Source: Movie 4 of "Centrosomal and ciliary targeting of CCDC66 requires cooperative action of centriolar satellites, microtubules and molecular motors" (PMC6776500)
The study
The authors ask how CCDC66, a retinal degeneration gene product found at centrosomes, cilia, microtubules and centriolar satellites (membrane-less granules scaffolded by PCM1 that cluster around the centrosome), reaches its different locations. They use bleaching experiments, depletions, drugs and particle tracking.

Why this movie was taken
It is one of three movies (3 to 5) following the behaviour of individual satellites. The cell is most likely an untreated interphase human RPE1 cell stably expressing GFP-CCDC66; the file caption does not state the line. Single panel, time-lapse confocal fluorescence. White signal is GFP-CCDC66, which marks both satellites and the centrosome; neither is labelled in the frames. A red mark in the first frame, and a red-to-orange trail in the last, are overlays added by the authors, apparently a tracked position over time, not a second fluorophore. The clock runs from 0 to 221.65 s over 156 frames, about 1.43 s apart. A scale bar is drawn, but its length is not given.

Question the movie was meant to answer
How do individual satellites behave over time, relative to one another and to the centrosome?

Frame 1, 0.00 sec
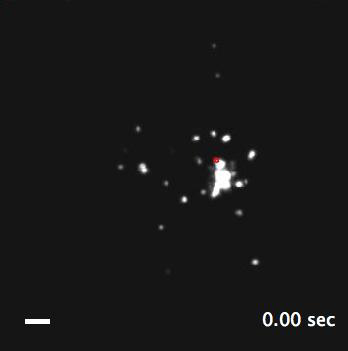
In this interphase cell, probably RPE1, CCDC66 is concentrated at two connected sites: the centrosome, and the PCM1-scaffolded satellites crowded around it. The large merged GFP-CCDC66 mass is most likely the centrosome plus satellites packed too closely to separate, and its saturated signal hides any centrioles inside. About twenty separate granules surround it, densest nearby and sparser and mostly dimmer farther out, as expected if they collect where microtubule minus ends converge. Their unequal brightness probably reflects different CCDC66 content or clustering, though depth in the focal plane also matters. One distant pair touches, and could be two satellites meeting, splitting or simply overlapping.

Other work shows that satellites diffuse locally and make bursts of directed travel along microtubules, with dynein carrying them toward the centrosome, and that they can fuse and divide. They are thought to store, deliver or hold back centrosome and cilium proteins, CCDC66 among them. The movie asks which of these behaviours individual granules show over under four minutes. The authors' mark sits at the edge of the central mass, so the tracked satellite appears to begin beside the centrosome. It may leave, stay tethered or merge, and a single frame cannot tell which.

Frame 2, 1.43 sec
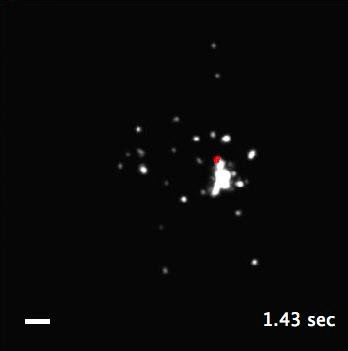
Most satellites barely move over this 1.43 s step, so they are held locally or jiggling within the crowded cytoplasm, while a few behave differently. The touching pair on the far side from the centrosome now appears as one compact bright granule, with a dimmer, elongated one about two-thirds of a scale bar away. One partner may have detached and run along a microtubule, its stretched shape perhaps reflecting movement during exposure. Equally, the pair may have closed up or overlapped while an unrelated satellite came into focus; one step cannot decide.

Drift through the focal plane is the likelier reading elsewhere: another granule appears between this group and the centrosome, and two faint ones brighten in place as others dim. CCDC66 gain or loss would have to be unusually fast to do this. The centrosomal mass keeps its overall form, and the marked satellite stays at its edge, so it has not yet left.

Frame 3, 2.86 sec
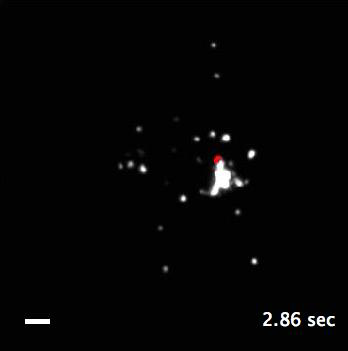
Satellites next to the centrosome are changing their contacts while most of their neighbours hardly move. On one flank, a small granule that sat beside the central mass is now joined to it by a faint bridge. On the other, the bright satellite stretches toward the mass as a nearby small granule fades. Both fit satellites docking or clustering, perhaps along microtubules, but overlap or blur from movement during exposure could look the same, so fusion is not shown.

In the distant group, the elongated granule nearly vanishes and a compact one appears between the two others, about 0.6 of a scale bar away. If it is the same satellite, it made a fast hop but changed direction, which weakens the earlier suggestion of a sustained run away from its partner. Loss of one and arrival of another in focus remains possible, especially since several granules elsewhere dim in place. The tracked satellite stays at the edge of the mass.

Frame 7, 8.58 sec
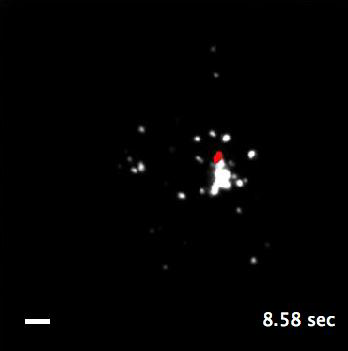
Satellites beside the centrosome make and break contacts within seconds without visibly fusing, while most others only jiggle in place, as expected for granules confined by crowded cytoplasm or local tethers. The small satellite that seemed bridged to the central mass is a separate granule again within one step and stays so, so my docking reading does not hold. On the opposite flank, the stretched satellite resolves into a bright granule and a smaller one nearer the mass; this could be a division, but two already overlapping satellites separating fits equally well.

In the distant group, a satellite settles against the brightest one and remains beside it for several seconds as a two-lobed pair, suggesting adhesion or shared confinement rather than coalescence.

The tracked satellite's overlay lengthens slightly away from the centrosome, still touching the mass, so it has shifted outward by only a fraction of the scale bar. Several peripheral granules brighten or fade nearly in place, probably through focal drift.

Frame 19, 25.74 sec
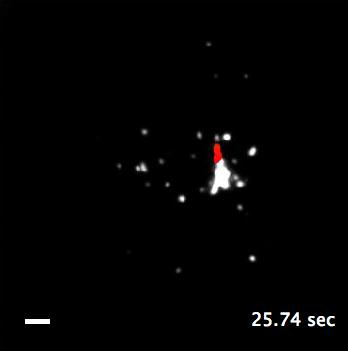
The tracked satellite makes a short outward excursion from the centrosome. Its overlay lengthens by about 0.3 of a scale bar between about 11 and 14 s, then stops growing. A brief microtubule-based run followed by a pause would explain this, but so would a diffusive step within a local confinement zone. The overlay is cumulative and covers the granule, but its shade changes with time. The newest shade stays at the outer end through 25.74 s, so the satellite probably remains where it stopped.

Just beyond the tip, another small satellite holds still until about 14 s, then shifts by about 0.2 of a scale bar by 17 s. It ends nearer both its bright neighbour and the tracked granule, about 0.4 of a bar from the neighbour, and stays there, still distinct. An abrupt small step so close in time to the tracked satellite's own could be a local rearrangement or shared tether, or chance.

The distant two-lobed pair stays together for these 17 s without rounding into one granule, strengthening the view that contact need not mean fusion. Most bright satellites near the centrosome hold position, and the fainter granules that come and go are probably crossing the focal plane.

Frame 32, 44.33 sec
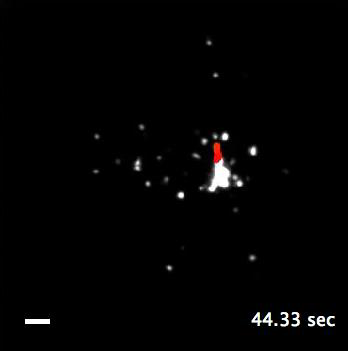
The tracked satellite makes no further outward progress over these 18.6 s. Its overlay tip holds still and keeps taking on the newest shade, so the excursion ended in a pause or local confinement rather than a return. The small satellite beyond the tip has stopped closing on its bright neighbour; both shift slightly together at nearly constant spacing, suggesting shared cytoplasmic movement or tethering.

The distant pair reorients and briefly looks like one granule at about 41 s, then shows two lobes again by 44 s. Its partners thus appear to stay distinct in close contact, so apparent merging is poor evidence of fusion.

In the last 3 s, a satellite near the overlay tip that had barely moved relocates by about 0.4 of a scale bar toward the centrosome within one step. A short dynein-driven hop would explain this. The faint signal left at its old site decays like the display's fading image of every vacated position, so it need not be a second granule, although exchange through focus is still possible. Near the centrosome, a granule stays elongated while almost stationary, probably two overlapping satellites rather than motion blur.

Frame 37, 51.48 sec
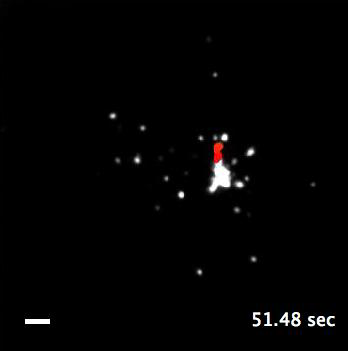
Long, fast satellite displacements now stand out from the local jiggling, and they do not head for the centrosome. The satellite farthest below the central mass stays put until 46 s, then within a single 1.43 s step relocates by one scale bar, mostly sideways relative to the centrosome, and settles slightly farther on. The dim spot left behind is only the fading image of its old position. So fast a hop is probably travel along a microtubule, though focal exchange remains possible.

The distant pair rearranges: one partner swings aside at 47 s and is gone in the next step, leaving one main granule. In that same step a satellite appears 1.3 scale bars farther out, slightly elongated, then moves another half bar the same way and stops, as bright as the lost partner. Separation followed by a kinesin-driven run outward is the best reading, so contact in the pair was reversible; exchange through focus is not excluded.

The tracked satellite's overlay gains a small sideways hook at its outer end, so it still wanders there, as confinement would allow.

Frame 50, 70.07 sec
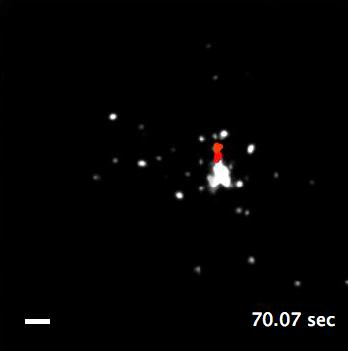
Exchange close to the centrosome dominates this interval, with no long run I can trace. On one flank, the elongated satellite beside the central mass resolves into two by about 60 s. The smaller granule then moves toward the mass over several seconds, and by 70 s only a faint bridge remains in the gap. This could be a satellite separating from its neighbour and joining the pericentrosomal cluster, by confined drift or slow microtubule-based transport. Because an earlier bridge came apart, I would not call it fusion or delivery.

On the other flank, the mass loses most of its narrow arm between 69 and 70 s, leaving a blunter edge with a small satellite beside it. The arm had been shrinking gradually since the start. Satellites packed there have probably moved in, dispersed or left focus, rather than the centrosome itself reshaping.

The tracked satellite's overlay barely extends, again supporting confinement. The satellite that hopped earlier stays near its new site, consistent with travel followed by a long pause. New distant granules appear without traceable paths, so focal entry is as likely as transport.

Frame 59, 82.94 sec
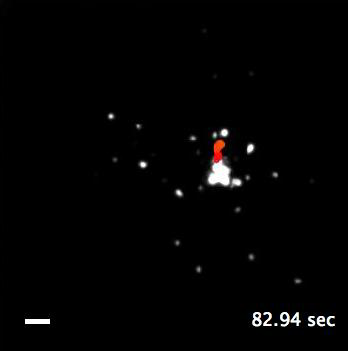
Satellites beside the centrosome again come into contact without clear delivery to it. The small granule that seemed to have joined the central mass is distinct in the gap by 74 s and remains so at 79 s. It then closes against its brighter neighbour, and by 83 s the two form one broad body. My suggestion that it joined the pericentrosomal cluster therefore looks wrong; it is probably shuttling locally between the two, and whether it has now fused or only overlaps is unresolved. On the other flank, the arm lost at about 70 s does not come back, so the pericentrosomal cluster has settled into a more compact form.

Farther out, a pair of satellites fades almost completely by 77 to 79 s, then one returns at nearly the same site. This strongly favours movement through the focal plane over CCDC66 loss.

Near the tracked granule, another satellite shifts sideways by about 0.4 of a scale bar over several seconds, briefly stretched, then stops: a short transport step or confined drift. From about 74 s the tracked satellite also edges outward by roughly 0.1 to 0.15 of a scale bar and slightly sideways. The two satellites beyond its tip move the same way by similar amounts while the centrosomal mass does not follow, so local cytoplasmic movement or a shared tether fits better than transport of one granule.

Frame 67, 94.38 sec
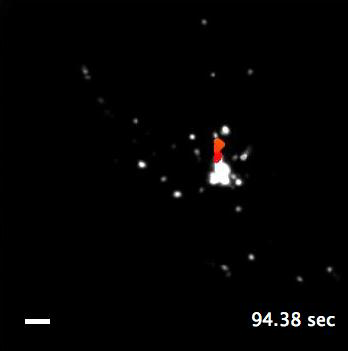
Several satellites make directed moves in both directions relative to the centrosome while most others stay put. The distal satellite that took up its site at about 50 s, apparently after leaving the distant pair, rests there until 90 s, then runs outward by about two scale bars in 4 s along a nearly straight path. This is the clearest long run so far and fits kinesin-driven transport toward microtubule plus ends. After about 91 s, a satellite on the opposite flank moves inward by about 0.3 of a scale bar, and a peripheral one that entered view at about 87 s also steps inward by about half a bar, as dynein would drive them, though short drift remains possible. Below the mass, another shifts sideways by about one scale bar, hesitating and partly reversing.

Faint signal lingers where several movers had been; it fades by the same fraction each frame at every vacated site, as image persistence would, so it is not shed CCDC66.

Beside the centrosome, the broad body separates into two granules again by 93 s, so it was overlap or contact, not lasting fusion. The tracked satellite's overlay gains only a sideways corner, still consistent with confinement.

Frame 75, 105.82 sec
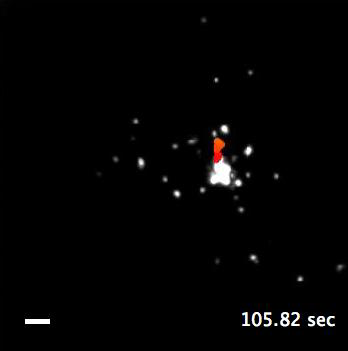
The outward-running satellite continues in bursts rather than as one smooth run. It covers about 1.5 scale bars within one step by 95.8 s, holds until 97.2 s, advances only slightly by 98.7 s, then travels about 1.7 more by 100 s with a slight turn. That brings it to the edge of the field, and it is gone in the next step, most likely having run out of view. This further supports kinesin-driven transport, with the pause perhaps a detachment, motor switching or a microtubule crossing.

My reading of sustained inward transport weakens: what appear to be the same two satellites have now reversed. The one beside the centrosome moves back outward by about 0.3 of a scale bar, mostly at about 101 s, and the peripheral one steps out by about 0.4 before 99 s. Opposing motors or local confinement could explain both.

Below the mass, the hesitating satellite shifts slightly farther, holds for seconds, then dims in place. Two distant granules brighten alternately at fixed sites, probably by focal drift. The tracked satellite's overlay does not extend.

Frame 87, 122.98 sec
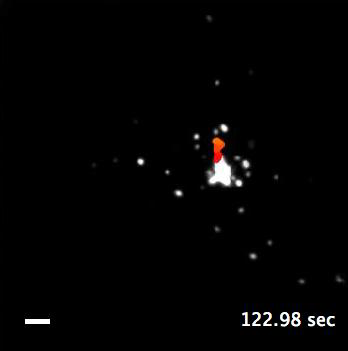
A satellite on the far side of the central mass from the tracked granule makes the clearest inward run so far. It holds still until about 116 s, moves 0.4 of a scale bar in one step, is out of focus for one frame, and by 120 s lies 1.4 scale bars from its start, almost straight toward the centrosome. There it pauses, well short of the mass. Dynein carrying it toward microtubule minus ends is the likely cause. This revives the inward transport I had downgraded: travel runs both ways, in bursts.

Between 120 and 121.5 s, the bright flank satellite that had earlier stepped inward and back relocates by about 0.8 of a scale bar in a single step and ends much closer to the centrosome, then holds. The decaying signal at its old site is its fading image. A short dynein step or release from a local anchor could do this, and it has not docked.

Most other granules jiggle, drift slowly or fade nearly in place. The tracked satellite's overlay gains only a small sideways corner, again consistent with confinement.

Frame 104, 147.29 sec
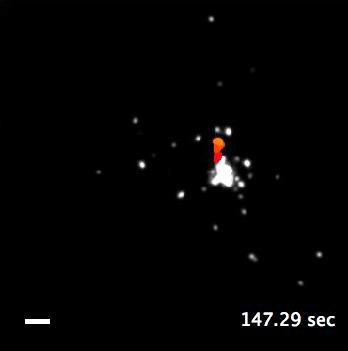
Inward transport appears again, in one peripheral satellite. It lingers at the far edge of the view until about 139 s, then within one step jumps about 1.2 scale bars almost straight toward the centrosome, slips back by about 0.2 and stops, still far from it. A short dynein run followed by a pause is the likely cause. The earlier inward runner does not go on to dock: it stays within about 0.2 of a scale bar of its stopping point, dimming and recovering several times and growing steadier after about 140 s. It is parked, and focal movement probably explains the dimming.

On the flank near the tracked satellite, a granule looks elongated at 143 s. By 147 s it is compact, with a dim partner about one scale bar away, so two overlapping satellites may have parted, although focal entry fits too.

Most bright satellites and the central mass shift together by about a tenth of a scale bar, which points to cell or stage drift, not transport. The tracked satellite's overlay gains no length, so confinement, now lasting over two minutes, remains the best reading.

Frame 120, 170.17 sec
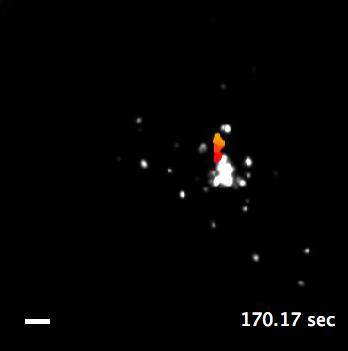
The tracked satellite moves outward again, showing that its confinement was not permanent. The overlay tip holds still until about 162 s, then creeps roughly 0.15 of a scale bar away from the centrosome by 170 s. So small and slow a step fits a shift within a loose local cage better than a motor-driven run.

Just beyond the tip, the two neighbouring satellites close gradually over the whole interval and are now touching, still two-lobed. Slow approach suggests confined drift or tethering, with no evidence of fusion.

The peripheral satellite that had jumped inward earlier jiggles near its stopping site until about 159 s, then in one step lands about 0.7 of a scale bar nearer the centrosome and stays there. A second dynein-driven hop after a rest of nearly 20 s is the likely cause.

On the tracked granule's flank, a second satellite appears on the centrosome side of a compact one at about 157 s. At about 162 s stretched signal spans the gap between them, and by 163 s one broader, brighter granule lies between the two sites. Two satellites coming together fits best, with focal exchange an alternative. Two others dim and return nearly in place, again favouring focal drift over CCDC66 loss.

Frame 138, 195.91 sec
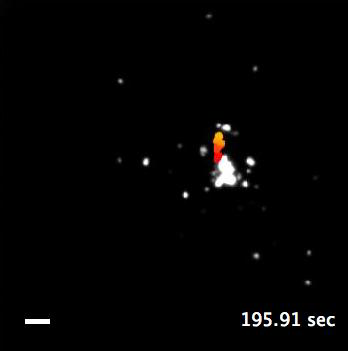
Outward transport resumes at the periphery. One satellite on the tracked granule's flank stays almost still until 189 s, makes a small step, then covers 1.1 scale bars in the next 1.43 s and about 0.4 more by 193 s, where it stops. Its intermediate positions line up on an oblique path that takes it about 1.5 scale bars farther from the centrosome, so kinesin-driven transport is likely. At the same time, the earlier inward runner below the mass, parked for over a minute, moves again: it shifts about 0.6 of a scale bar obliquely inward between 187 and 190 s, then vanishes at its new site at about 194 s, probably by leaving focus. Long rest broken by a brief move thus remains the common pattern, and one satellite can repeat it.

Beyond the overlay tip, the touching pair looks nearly single at 183 to 187 s, but a small satellite stands apart from the bright one by 196 s. That favours contact without fusion, although another granule could have entered focus.

The tracked satellite's overlay creeps outward by barely a tenth of a scale bar until about 174 s and then stops, so its outward step has ended and local confinement has resumed.

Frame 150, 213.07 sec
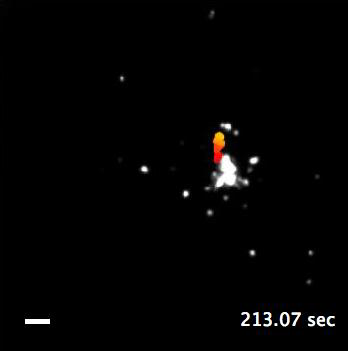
No satellite makes a traceable long run over these 17 s; local rearrangement and focal exchange dominate. On the tracked granule's flank, a bright distal satellite shifts about 0.3 of a scale bar by 204 s, looking stretched on the way, then holds. Its path runs around the centrosome rather than toward or away from it, so a cage-limited step or a short ride on a crossing microtubule both fit.

The two-lobed satellite beside the overlay is bright at 199 s, then within 3 s leaves only faint spots. Loss from focus or parting of its components is likelier than CCDC66 release that fast. Below the mass, a satellite returns at 199 s within 0.2 of a scale bar of where the parked inward runner vanished 4 s earlier, and stays. It is probably the same one back in focus, still short of the centrosome. A peripheral satellite also fades and returns almost in place. Another appears below the mass by 213 s, with no visible departure from it.

Beyond the overlay tip, the small satellite touches its bright neighbour again, still distinguishable, which supports reversible contact. The tracked satellite's overlay does not lengthen, so confinement continues.

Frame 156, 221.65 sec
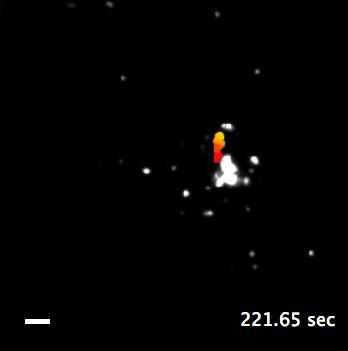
Stop-and-go transport continues to the end. A peripheral satellite below the mass rests until about 214 s, nudges inward, then by 217 s lies about 1.2 scale bars away on an oblique path toward the centrosome. It is lost from view in the next step; at 221.65 s a granule appears one scale bar farther along nearly the same line. A second dynein-driven burst fits, perhaps along a bent or off-axis microtubule, but the gap makes identity uncertain. Another satellite, just entering view at the far edge, shifts about 1.6 scale bars in one step, also obliquely inward.

Nearer the mass, a small satellite seems to leave a brighter partner by almost one scale bar and rejoin it a step later, though focal exchange could mimic this.

The tracked satellite's overlay stays unchanged, ending just under one scale bar from its start: nearly four minutes near the centrosome, mostly confined, while others cover more in seconds. Neighbouring satellites often behave independently, and none has shown clear delivery to the centrosome.

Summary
CCDC66 is concentrated at the centrosome, in satellites packed around it, and in separate satellites farther out, where microtubules probably provide tracks. Most separate satellites are confined by crowding or tethers, with brief, probably motor-driven moves. The tracked satellite shifts outward from the centrosome at about 11 to 14 s, edges outward with its neighbours from about 74 s, and creeps outward again at about 162 to 174 s. Its overlay spans just under one scale bar after 221.65 s, and the newest shade stays near its outer end, so no return is hidden.

Others travel farther in seconds. One hops a scale bar sideways between 46 and 47 s. One apparently leaves a distant pair at 47 s, rests from about 50 to 90 s, then runs outward in bursts until it reaches the edge of view at 100 s. One runs inward at 116 to 120 s, parks for over a minute, and steps inward again at about 190 s; another moves outward at 189 to 193 s. Kinesin and dynein are likely drivers, but neither is visible. Beside the centrosome, satellites repeatedly touch and separate; an apparent joining at 70 s is undone by 74 s, and another at 83 s by 93 s. The pericentrosomal mass persists throughout but loses a narrow arm at about 70 s for good. Many granules fade and return nearly in place, probably by focal drift.

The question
The movie answers partly. Individual satellites often behave independently: near neighbours rest while others move, and one satellite can switch between resting and travelling. Some close neighbours, including the tracked satellite and the two beyond its tip, also shift together. Relative to the centrosome, satellites move outward (90 to 100 s), inward (116 to 120 s) and obliquely or sideways (46 to 47 s), often more than a scale bar within one 1.43 s step. The tracked satellite stays nearby but ends farther out, as its overlay shows at 25.74, 147.29 and 221.65 s. Satellites meet reversibly (70 to 93 s), but no fusion, division or delivery to the centrosome is clear. Saturation hides events inside the mass, and one focal plane, 1.43 s sampling and an overlay covering its own granule limit identity. Each vacated position also fades over two or three frames on display, so a faint spot left behind is not evidence of a second granule or of shed CCDC66. The movie cannot show which motors or tethers act.

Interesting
First, two satellites beyond the overlay tip stay neighbours, about half a scale bar apart at the start, closer from 17 s, touching by about 160 to 170 s, and distinguishable again by 196 s. They may share a tether or have surfaces that resist coalescence. I am fairly confident of the proximity, less so of the small one's identity after contact, and not of the cause. Two-label, three-dimensional imaging with PCM1, before and after nocodazole, would separate fusion from overlap and test microtubule dependence.

Second, a few bright satellites on both sides of the mass appear to hold nearly the same sites throughout, while others run and then park for 40 s or more. Anchoring could create long-lived parking places. My confidence is moderate, because replacement could look the same. Photoactivating one satellite would test identity; tracking with labelled microtubules and acute dynein inhibition would test anchoring.

Third, the pericentrosomal mass loses its narrow arm, which shrinks over the first minute and then disappears within about one step near 70 s without returning. Satellites may rearrange around a stable centrosome, or a cluster of them may leave focus. My confidence is high for the lasting change and low for its cause. Unsaturated volumetric imaging with centrin and PCM1 markers would test this.

